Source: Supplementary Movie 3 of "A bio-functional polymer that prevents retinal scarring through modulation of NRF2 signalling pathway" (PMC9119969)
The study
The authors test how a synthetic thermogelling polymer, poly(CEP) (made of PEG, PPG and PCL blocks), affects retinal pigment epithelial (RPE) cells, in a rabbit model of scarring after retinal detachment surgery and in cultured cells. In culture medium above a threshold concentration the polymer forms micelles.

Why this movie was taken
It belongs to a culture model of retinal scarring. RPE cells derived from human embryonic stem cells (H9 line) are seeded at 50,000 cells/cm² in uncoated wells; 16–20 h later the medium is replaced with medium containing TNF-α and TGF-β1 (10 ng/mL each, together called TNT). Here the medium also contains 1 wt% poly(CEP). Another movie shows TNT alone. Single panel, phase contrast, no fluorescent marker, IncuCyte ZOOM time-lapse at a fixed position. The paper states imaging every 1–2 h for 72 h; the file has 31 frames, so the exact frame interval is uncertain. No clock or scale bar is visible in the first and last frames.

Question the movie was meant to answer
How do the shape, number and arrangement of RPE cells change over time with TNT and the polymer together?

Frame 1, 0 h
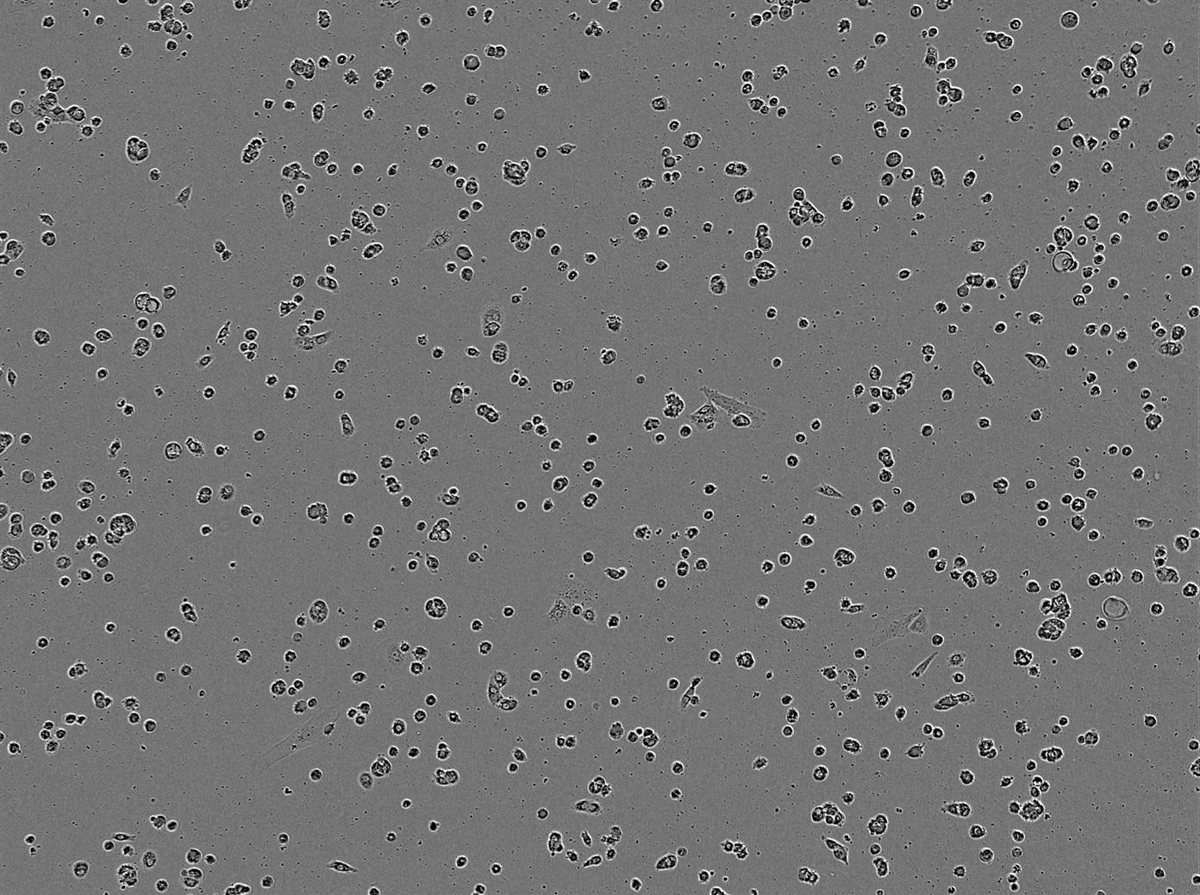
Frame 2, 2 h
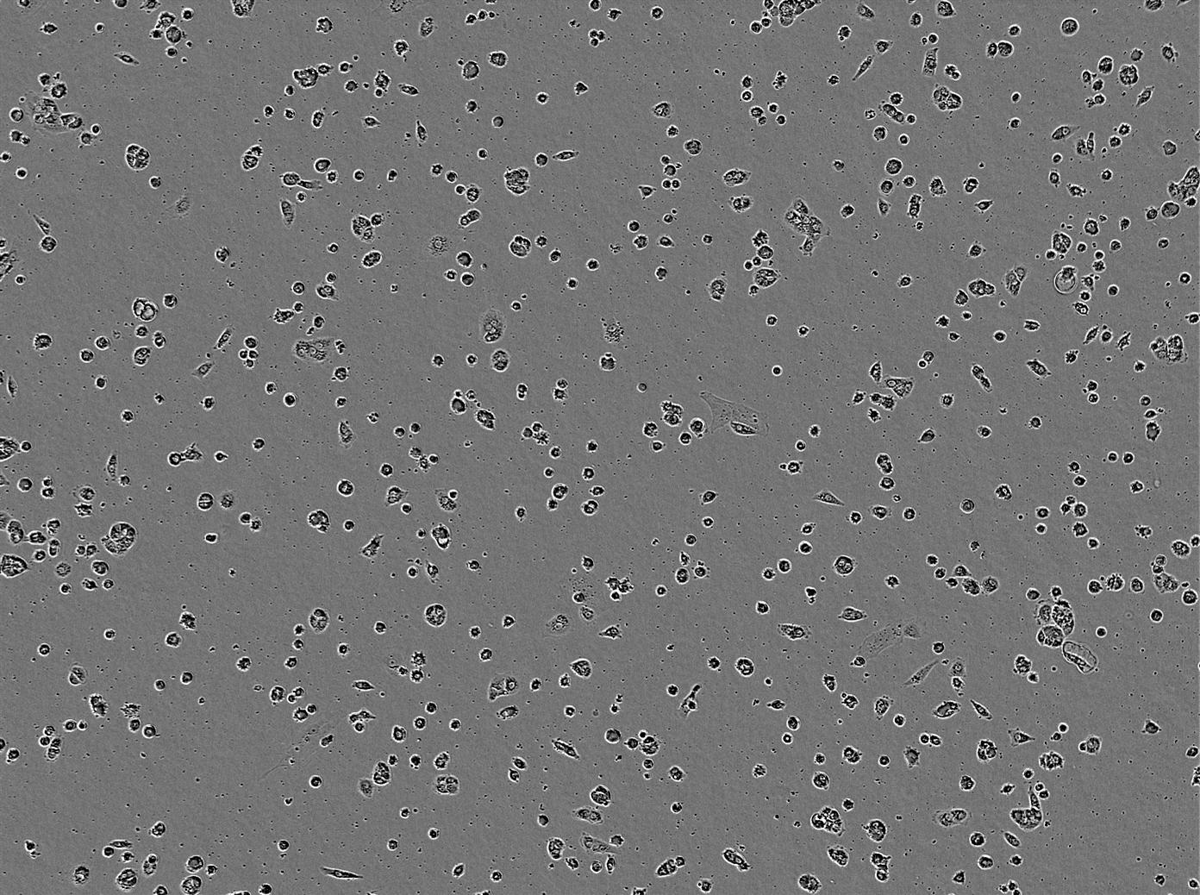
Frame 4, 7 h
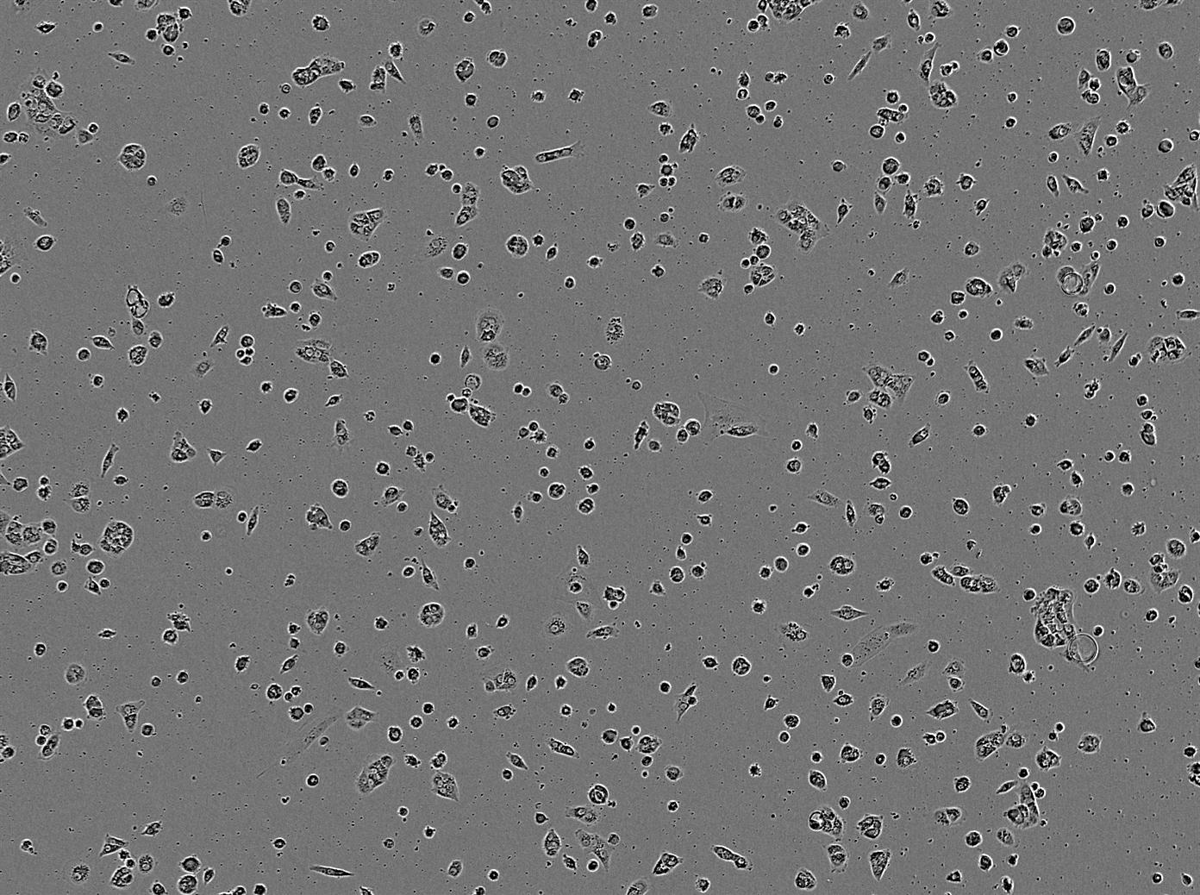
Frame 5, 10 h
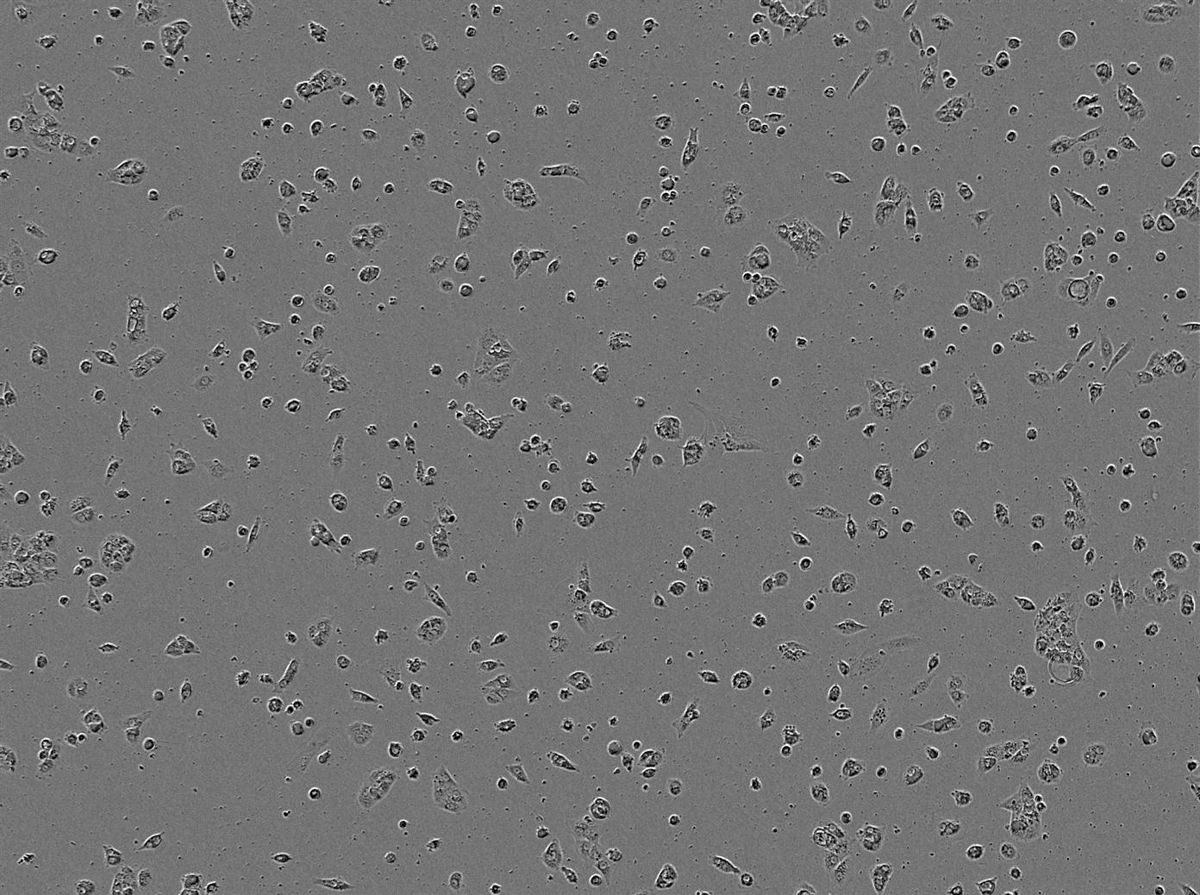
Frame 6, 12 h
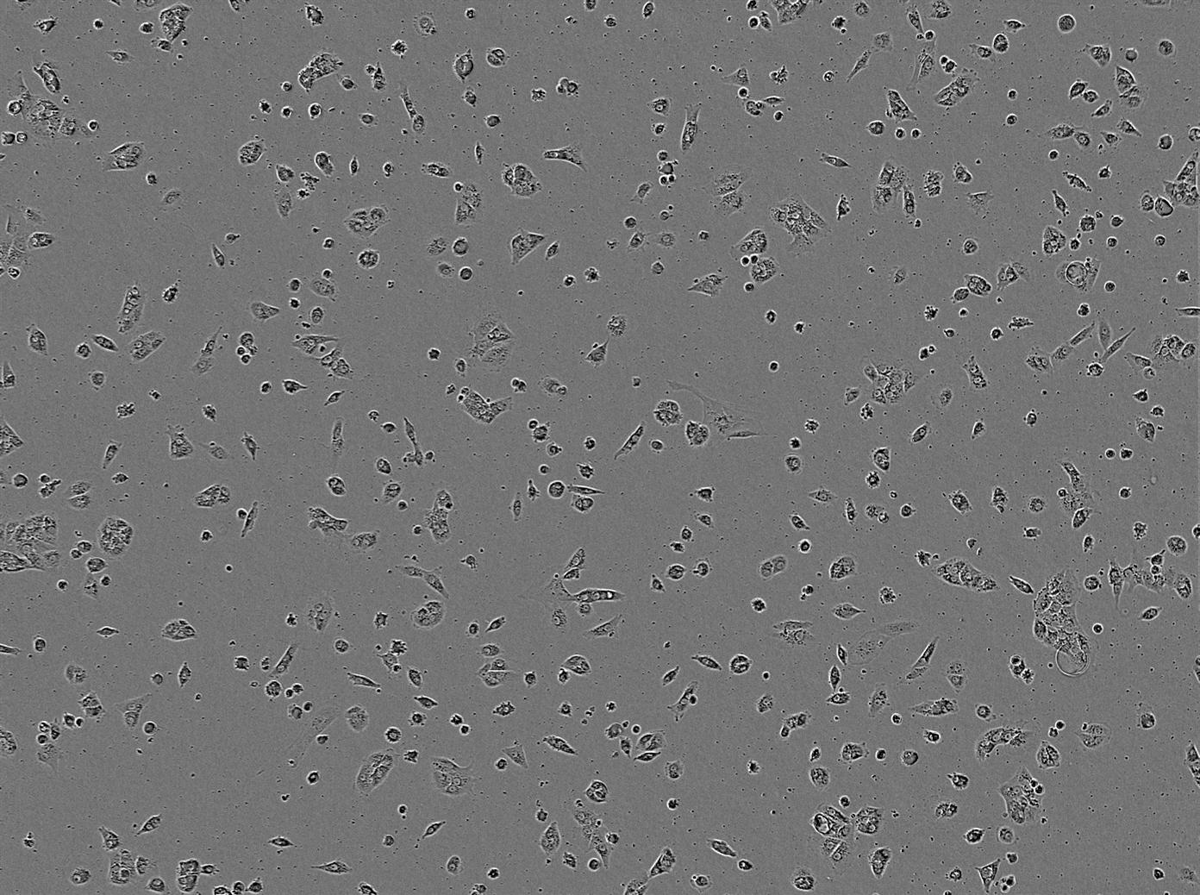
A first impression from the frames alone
One giant ring-like compartment may persist, drift with its host, and swell and shrink for about 65 h. Seen: a thin-walled, optically clear ring abuts a cell group at 0 h, and a similar ring recurs within a short distance in most sampled frames to about 50 h. It is round and tucked under cells to 24 h, prominent at 29-31 h, oval at 38-43 h and small at 46-50 h. It is not clearly recognised at 53-55 h, then a large ring stands close by at 58 h and shrinks to 65 h. The notes treat these as several rings and call at least one lost at the large island. Established: RPE moves fluid across its epithelium, and polarised cells that lose an outside surface can form vacuole-like apical lumens. Inference: this could be one long-lived fluid compartment, such as an internalised apical lumen, a macropinocytic vacuole or a sealed remnant of epithelium, that fills and leaks repeatedly without killing its host. Uptake of polymer micelles could also contribute osmotically. Identity across the 34 h and 53-55 h frames is not secure.

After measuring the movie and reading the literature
Clear ring persists two days, also without polymer
One clear, thin-walled ring among the retinal pigment cells can be followed for about 46 hours, but the large ring seen later most likely belongs to a different cell, and two similar rings appear in the single movie made without the polymer.

What these rings are cannot be tested here: there is no membrane or fluid marker and no depth. What can be tested is whether one ring persists, pulses and reaches 65 h. Persistence holds for one ring to about 46 h; repeated pulsing does not; the link to 65 h is most likely wrong.

At the start there are two large, clear, thin-walled rings on the right. A leans on a small rounded cell; B lies free of all cells. B meets an island, has a spindle cell stretched across it, enlarges from about 20 to 27-29 px and is not seen in the crop at frame 7. Cells attach and spread around A, and it ends 48 px away after stage jitter is removed. I can follow A by eye in all 20 frames to frame 20. The weak link is frames 12-14, where it moves furthest and changes from a faint shell to a double outline and then a dark-walled oval.

A's wall is 17-20 px across in frames 1-12, within measurement scatter. It is then 14-15 px, rises to 18 px at frame 19 and falls to 13 px at frame 20. At frame 22 the host holds several small bright vacuoles. That allows one modest refill.

At frames 23-24 no ring is seen. A spindle cell occupies the earlier host's place and is still there when the later ring appears higher up at frame 25. Other ring-bearing cells were nearby at frames 19-21. The later ring shrinks from 17 to 10 px by frame 29.

The one TNT movie without polymer holds two similar rings; C, 16-19 px, is carried by cells through frames 1-13. Polymer is therefore not required. Whether it changes their number is unknown, because my automatic count failed its positive control.

My reading, an inference, is that the early rings are hollow remnants of dissociation and seeding to which living cells cling, and the later dark-walled lumens are vacuoles or wrapped remnants. Against it: B enlarges, C may grow slightly, and A has no missing frame. A swelling cyst or an intracellular compartment up to frame 20 stays possible.

The source text passages, Figs 2-4 and searched supplements do not mention the rings; Figs 1, 5, 6 and supplementary pictures were not viewed. The nearest opened papers show long-lived cell-in-cell vacuoles and reversible watery vacuoles. What remains new is a few undescribed rings, of low interest.

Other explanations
1. One intracellular fluid compartment (vacuole or internalised apical lumen) through f1-20, then lost (about 20%). For: near-continuous track, one refill f16-19, multivacuolar remnant at f22. Against: cell-free shell B, A standing clear of its small neighbour at f1, several cells around one shell.
2. The proposed full version, one pulsing compartment for about 65 h (about 5%). Against: no ring at f23-24, different host position, other ring-bearing cells nearby, flat size in f1-12.
3. Small multicellular or reversed-polarity RPE cyst that can swell (about 15%). For: clumps are present at seeding; cells surround A in f5-12; B enlarges by f3. Against: no cells visible in the wall of B at f1.
4. Air bubble, polymer droplet or plate mark (about 5%). Against: weak optical contrast, moves with cells, present without polymer.
5. Polymer-driven osmotic vacuole: not required, because two rings of similar size occur in the one movie without polymer and A is full size in the first frame. A contribution of polymer to number or size is untested; the automatic count failed its positive control.

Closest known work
Nearest opened: PMC5624876 (passages read): entosis in adherent A431 and MCF7 cells, hourly time-lapse for 80 h, rounded body in a large vacuole, last stage >24 h. Same: long-lived round structure in or under a host. Differs: tumour cells, inner cell visible and degraded; here the interior is mostly clear.
PMC11599563 (opened, passages): watery LAMP-1-positive vacuoles after hypotonicity or ion loss, lasting many hours and reversible. Same: clear phase-contrast vacuoles that can shrink in live cells. Differs: numerous small induced vacuoles, not free-standing shells.
PMC13547361 (search abstract only, not opened): large microvilli-rich vacuolar apical compartments that open to start a lumen. Same: internal apical compartment. Differs: needs apical markers, untested here.
PMC3554725 (abstract only): human ES-cell neuroepithelial cysts with a single lumen that give RPE. Differs: multicellular cysts in Matrigel.
PMC10753850 (abstract only): blebs and detached blebs as vesicles. Differs: cancer context.
What is left as new: only the description of a few such rings in replated ES-derived RPE, one followed about 46 h. Seven searches found no match; weak evidence of absence.

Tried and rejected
Automatic hole detector for counting rings: found 0 of 25 hand-marked ring frames, so its near-zero counts were discarded. First ellipse fit locked on inner structures in many frames. Outer-edge fit failed on some frames (A f3, f4, f17-19; late f26; most of C f1-5; B f5). Closed dark-wall trace with overlay used for sizes, still noisy for A f2, f7 and C f1-9, where it catches adjacent cells. The hand-placed seeds for A make the track a visual one. Plate mark rejected by jitter-corrected motion. Ring frequency with versus without polymer not established. Micrometre sizes not given: no scale bar.

